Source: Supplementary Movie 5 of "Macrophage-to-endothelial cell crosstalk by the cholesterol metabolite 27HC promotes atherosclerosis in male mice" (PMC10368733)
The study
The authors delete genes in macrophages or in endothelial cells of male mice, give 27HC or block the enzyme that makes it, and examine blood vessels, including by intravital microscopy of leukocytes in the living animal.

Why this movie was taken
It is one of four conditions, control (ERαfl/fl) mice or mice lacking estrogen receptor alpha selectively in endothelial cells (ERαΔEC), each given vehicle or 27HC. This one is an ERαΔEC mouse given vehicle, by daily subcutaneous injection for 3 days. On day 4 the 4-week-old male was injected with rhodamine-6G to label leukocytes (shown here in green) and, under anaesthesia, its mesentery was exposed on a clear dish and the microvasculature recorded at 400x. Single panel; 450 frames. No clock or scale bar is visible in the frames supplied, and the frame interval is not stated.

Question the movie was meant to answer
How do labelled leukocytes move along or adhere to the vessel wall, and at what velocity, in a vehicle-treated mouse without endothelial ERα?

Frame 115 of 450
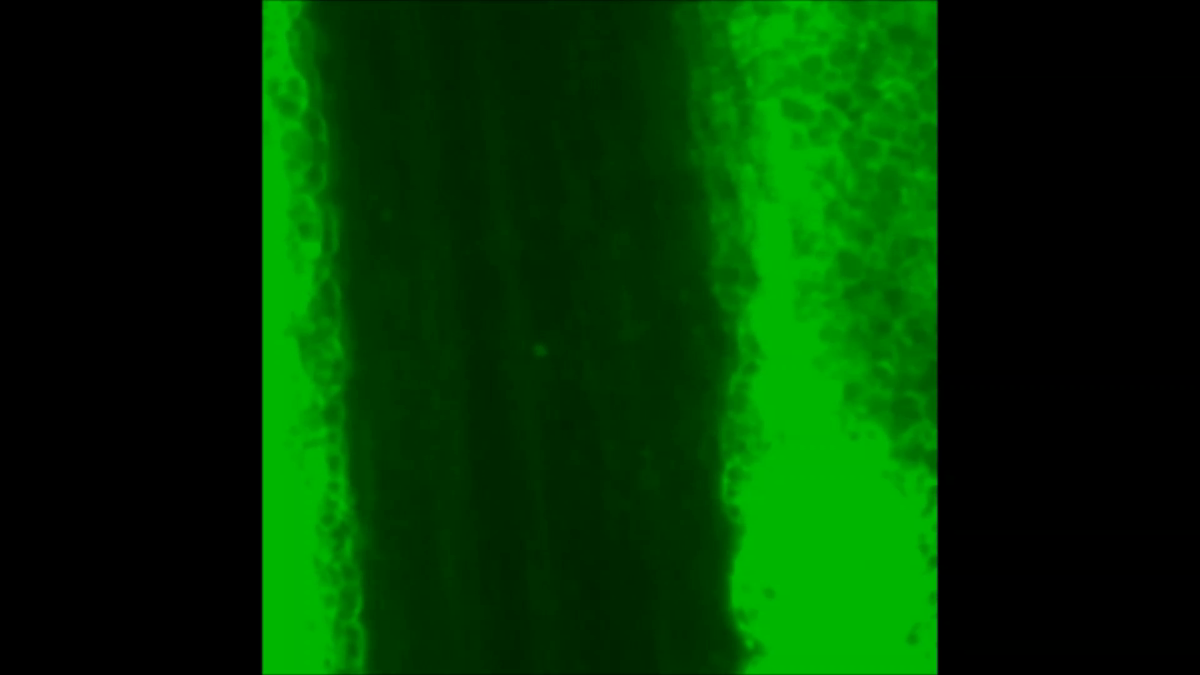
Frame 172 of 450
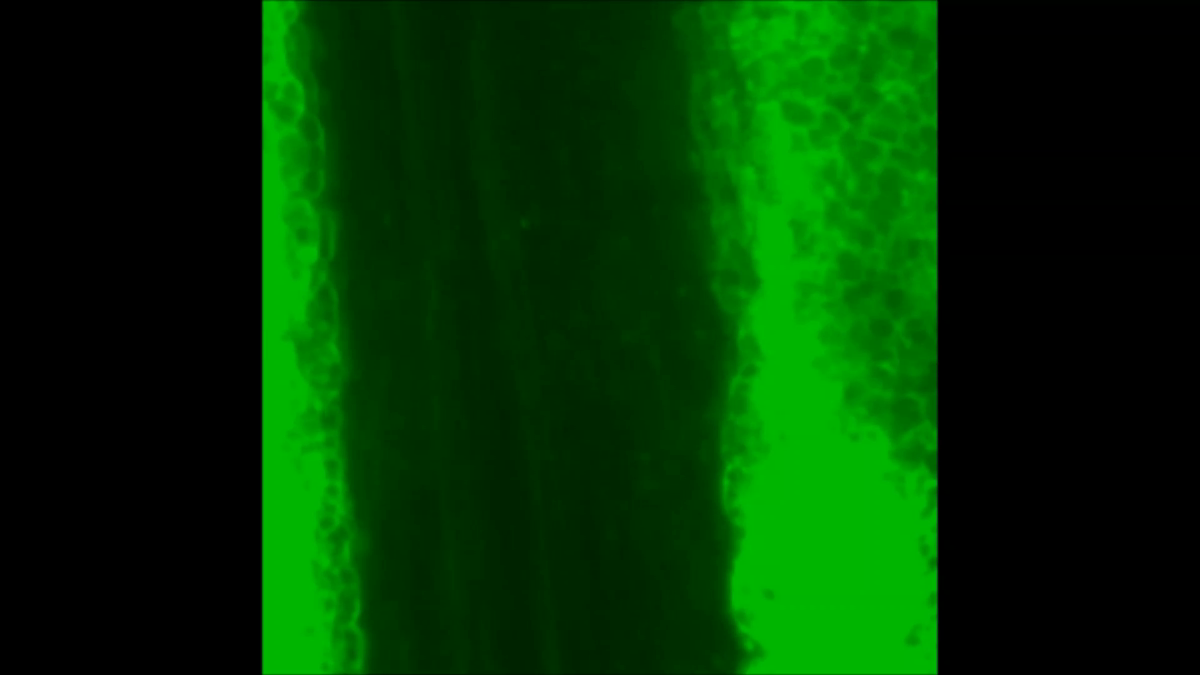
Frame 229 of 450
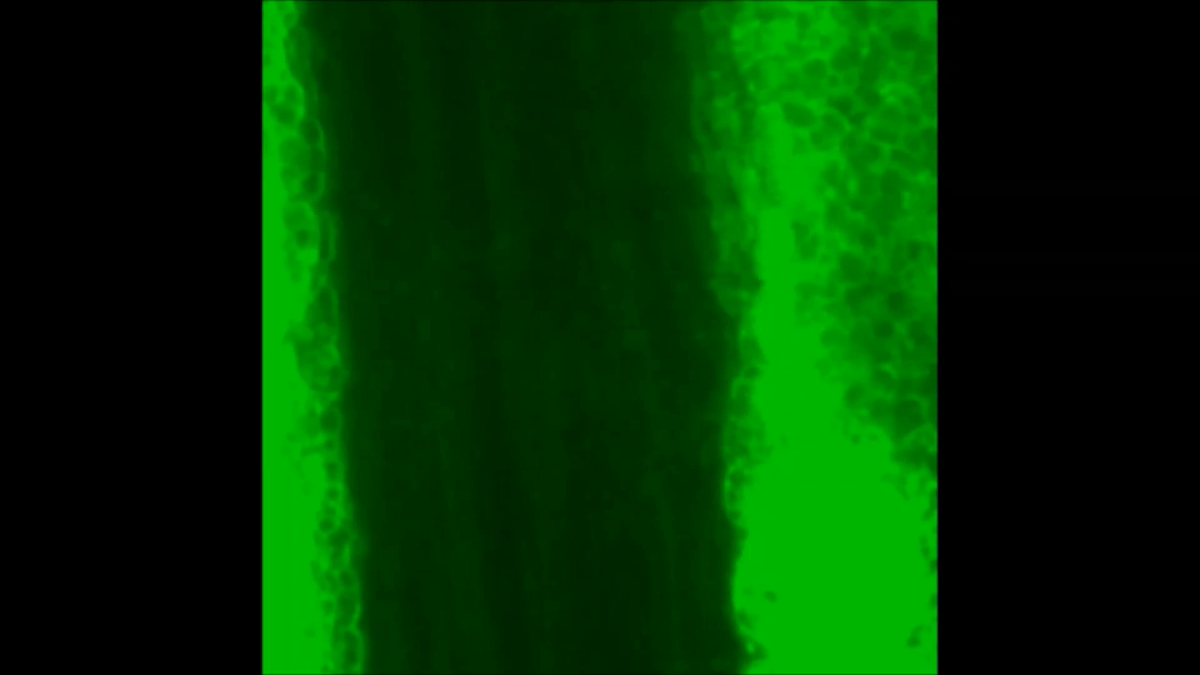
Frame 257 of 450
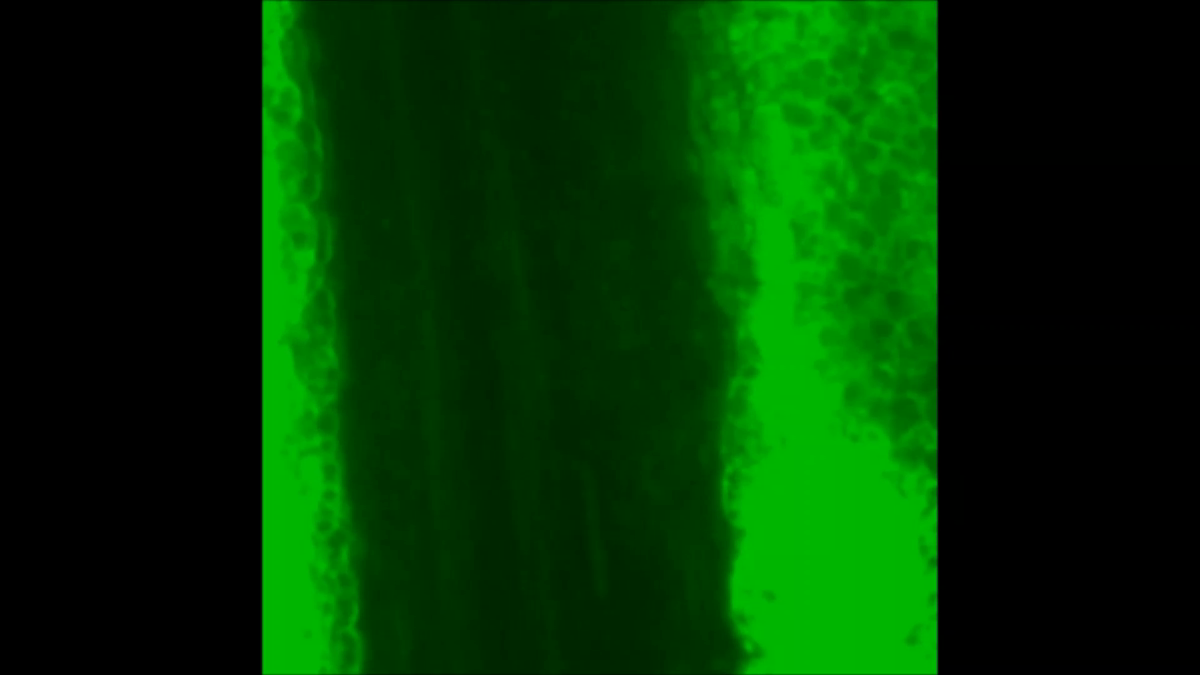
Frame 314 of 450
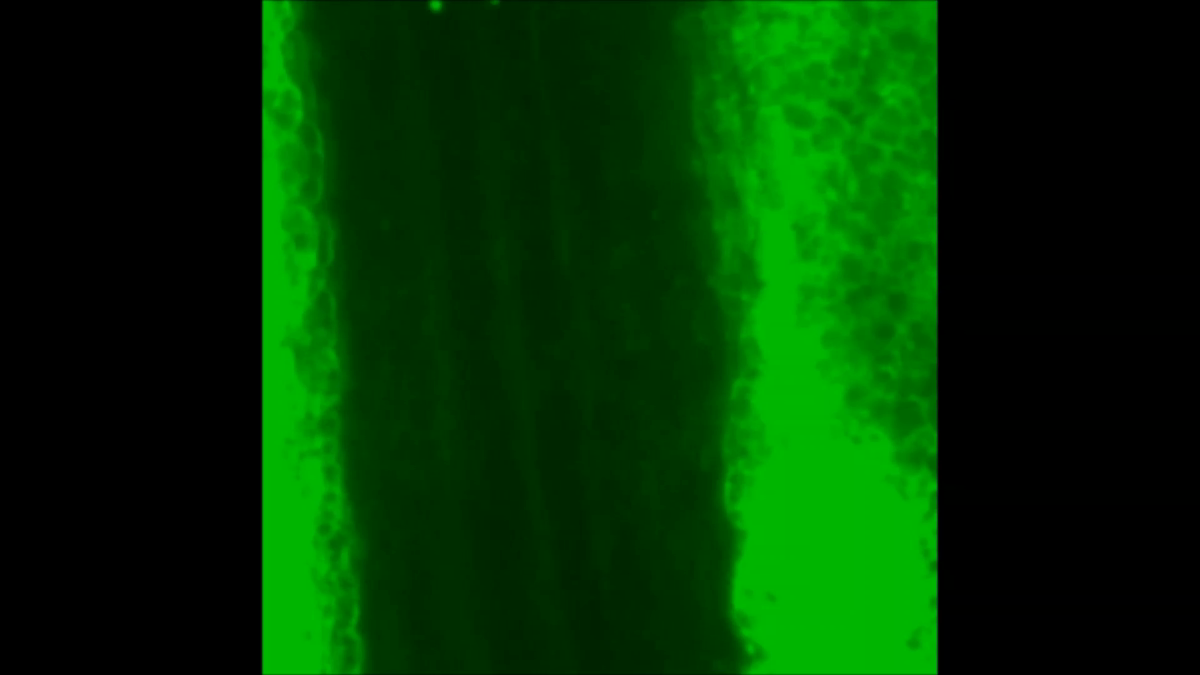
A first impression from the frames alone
Different rollers let go, re-attach and leave at the same levels of the vessel, suggesting fixed adhesive patches and gaps. By the frame-by-frame notes, six cells leave or start a hop near 0.2-0.25 lumen widths (including frames 76-77, 163-166, 214-215, 332-333 and 348-350), three are caught again near 0.55, and five leave near one lumen width. The sheets agree in part: the faint roller at frame 116, the trio at 103, the small body at 193 and the bright cell at 373 all lie in nearly the same small area shortly before they are lost. Cells separated by up to about 270 frames share these places, so a property of the vessel is more likely than of each cell. Inference: patchy P-selectin or glycocalyx, endothelial borders, or local wall shape and shear. Heterogeneous selectin display is known in venules; a map from release points in a vessel without endothelial ERα would be less familiar. Few events, and a curved or tilted wall leaving focus could contribute, although streaks at several releases argue for true detachment.

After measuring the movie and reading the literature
Rolling white cells let go at shared spots
In one mouse vein, six of six white cells or clumps rolling in one narrow lane let go of the wall at nearly the same place, and four of four that were caught again let go at a second shared place; why is untested.

Leukocytes roll while bonds hold and are swept off when they fail. If failure were each cell's own chance, successive cells should let go at scattered places. In one lane of this venule they do not.

What cannot be settled comes first. Nothing was stained and flow was not measured, so the cause is untested. The one available test of whether the levels ride with the wall was mixed: drift correction tightens the first release level but loosens the recapture and final levels.

What is seen: 6 of 6 cells or clusters rolling in the main lane leave slow rolling at y 69-92, at frames 76, 87, 163, 214, 332 and 349. Three of 6 are caught again at y 195-203, after crossing 107-134 px in one to three frames; the cluster is caught further on, at about 316, and two are not caught. All 4 recaught leave again at about 362-378. Uniform or constant-hazard release gives p 0.001-0.03 for the first level when near-simultaneous cells count once. Three singles share the overall speed profile (mean r 0.79, p about 0.002), mostly because the gap is shared; within slow patches agreement is mostly not significant.

Artefacts explain little. Streaks follow at least four of ten releases and cells reappear sharp, though one cell dimmed before leaving. A neighbour rolls smoothly during a hop, so frames were not dropped.

Other lanes are mixed. Two cells to the right speed up at y 65-97, but two to the left pass the release level already fast. A boundary wider than one lane would fit shear or wall shape as well as patchy selectin, and I cannot separate them.

The other movies do not repeat the release levels: track ends cluster only in crowded movie 1 of three tested. A weaker effect is common: different cells share fast or slow places in 4 of 5 movies, not significantly in movie 2. It is present with endothelial ERα intact, so nothing points to ERα loss.

The parts of the paper I read give mean velocity only; Supplementary Fig. 3e, cited with this experiment, was not opened. The nearest opened work shows detachment and recapture on printed P-selectin bands in vitro. What remains new is a shared set of release levels in one living venule. It is a modest case of a known kind. Longer recording of one segment, with focus steps, flow tracers and staining for P-selectin and glycocalyx, would decide it.

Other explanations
1. Local wall shape or shear: about 35%. For: faster motion begins at y about 65-95 in more than one lane. Against: no obvious lumen-width step, but depth is invisible. Not separable from patches here.
2. Focus loss on a curved wall: about 8% as main cause. For: one cell dims before release; no slow rolling is seen below about 390. Against: streaks, stable widths, sharp reappearance.
3. Coincidence: about 7%. Post hoc, few independent episodes; conservative p 0.001-0.03.
4. Other, including coupling between cells: about 5%. The jam at f91-118 involves contact, but singles at f163-201 and f350-375 repeat the levels alone.
5. Dropped or spliced frames: rejected. No duplicate frame, and at f76-77 a second roller moves smoothly during the hop.
6. Loss of endothelial ERα as cause: no support. Location-dependent speed also occurs in movies 1, 3 and 4, which are not ERαΔEC; release levels were not compared across genotypes in enough vessels to test it.

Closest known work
Nearest opened: PMC3110418. HL60 cells roll on printed P-selectin bands, detach from an edge and reattach on a downstream band. Same: release and recapture tied to position. Different: known artificial pattern in vitro. Left as new: successive cells sharing release levels in one living venule, with the pattern inferred only from their motion.
PMC7548125 (opened): endothelial selectin clusters corralled by CD44-spectrin are needed for rolling. Different: clusters of a few molecules in culture, not vessel stretches many cell diameters long.
PMC11351379 (abstract opening only): heterogeneous endothelial adhesion molecules and recruitment in septic lung.
PMC6107195 (abstract opening only): curvature, glycocalyx damage and patterned leukocyte adhesion in vitro; supports the shear rival.
Older in vivo work on velocity variation along venules is remembered, not retrieved; it may cover this.

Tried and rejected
All-peaks kymograph was dominated by compression blocks; guided tracking replaced it. The small roller's track jumped to the trio at f91, so it was cut at f90. Left-wall drift first locked on a static pattern, redone with high-pass images. Drift-corrected clustering mixed. Slow-patch speed agreement mostly not significant. Track-end clustering null in movies 2 and 4. Printed p = 0.0004 replaced by about 0.002, the exact floor of that test. My earlier statement that brightness was constant up to release was too broad: one cell dims. In crowded movies, adherent cells as obstacles and uncorrected stage drift may contribute to position-dependent speed.

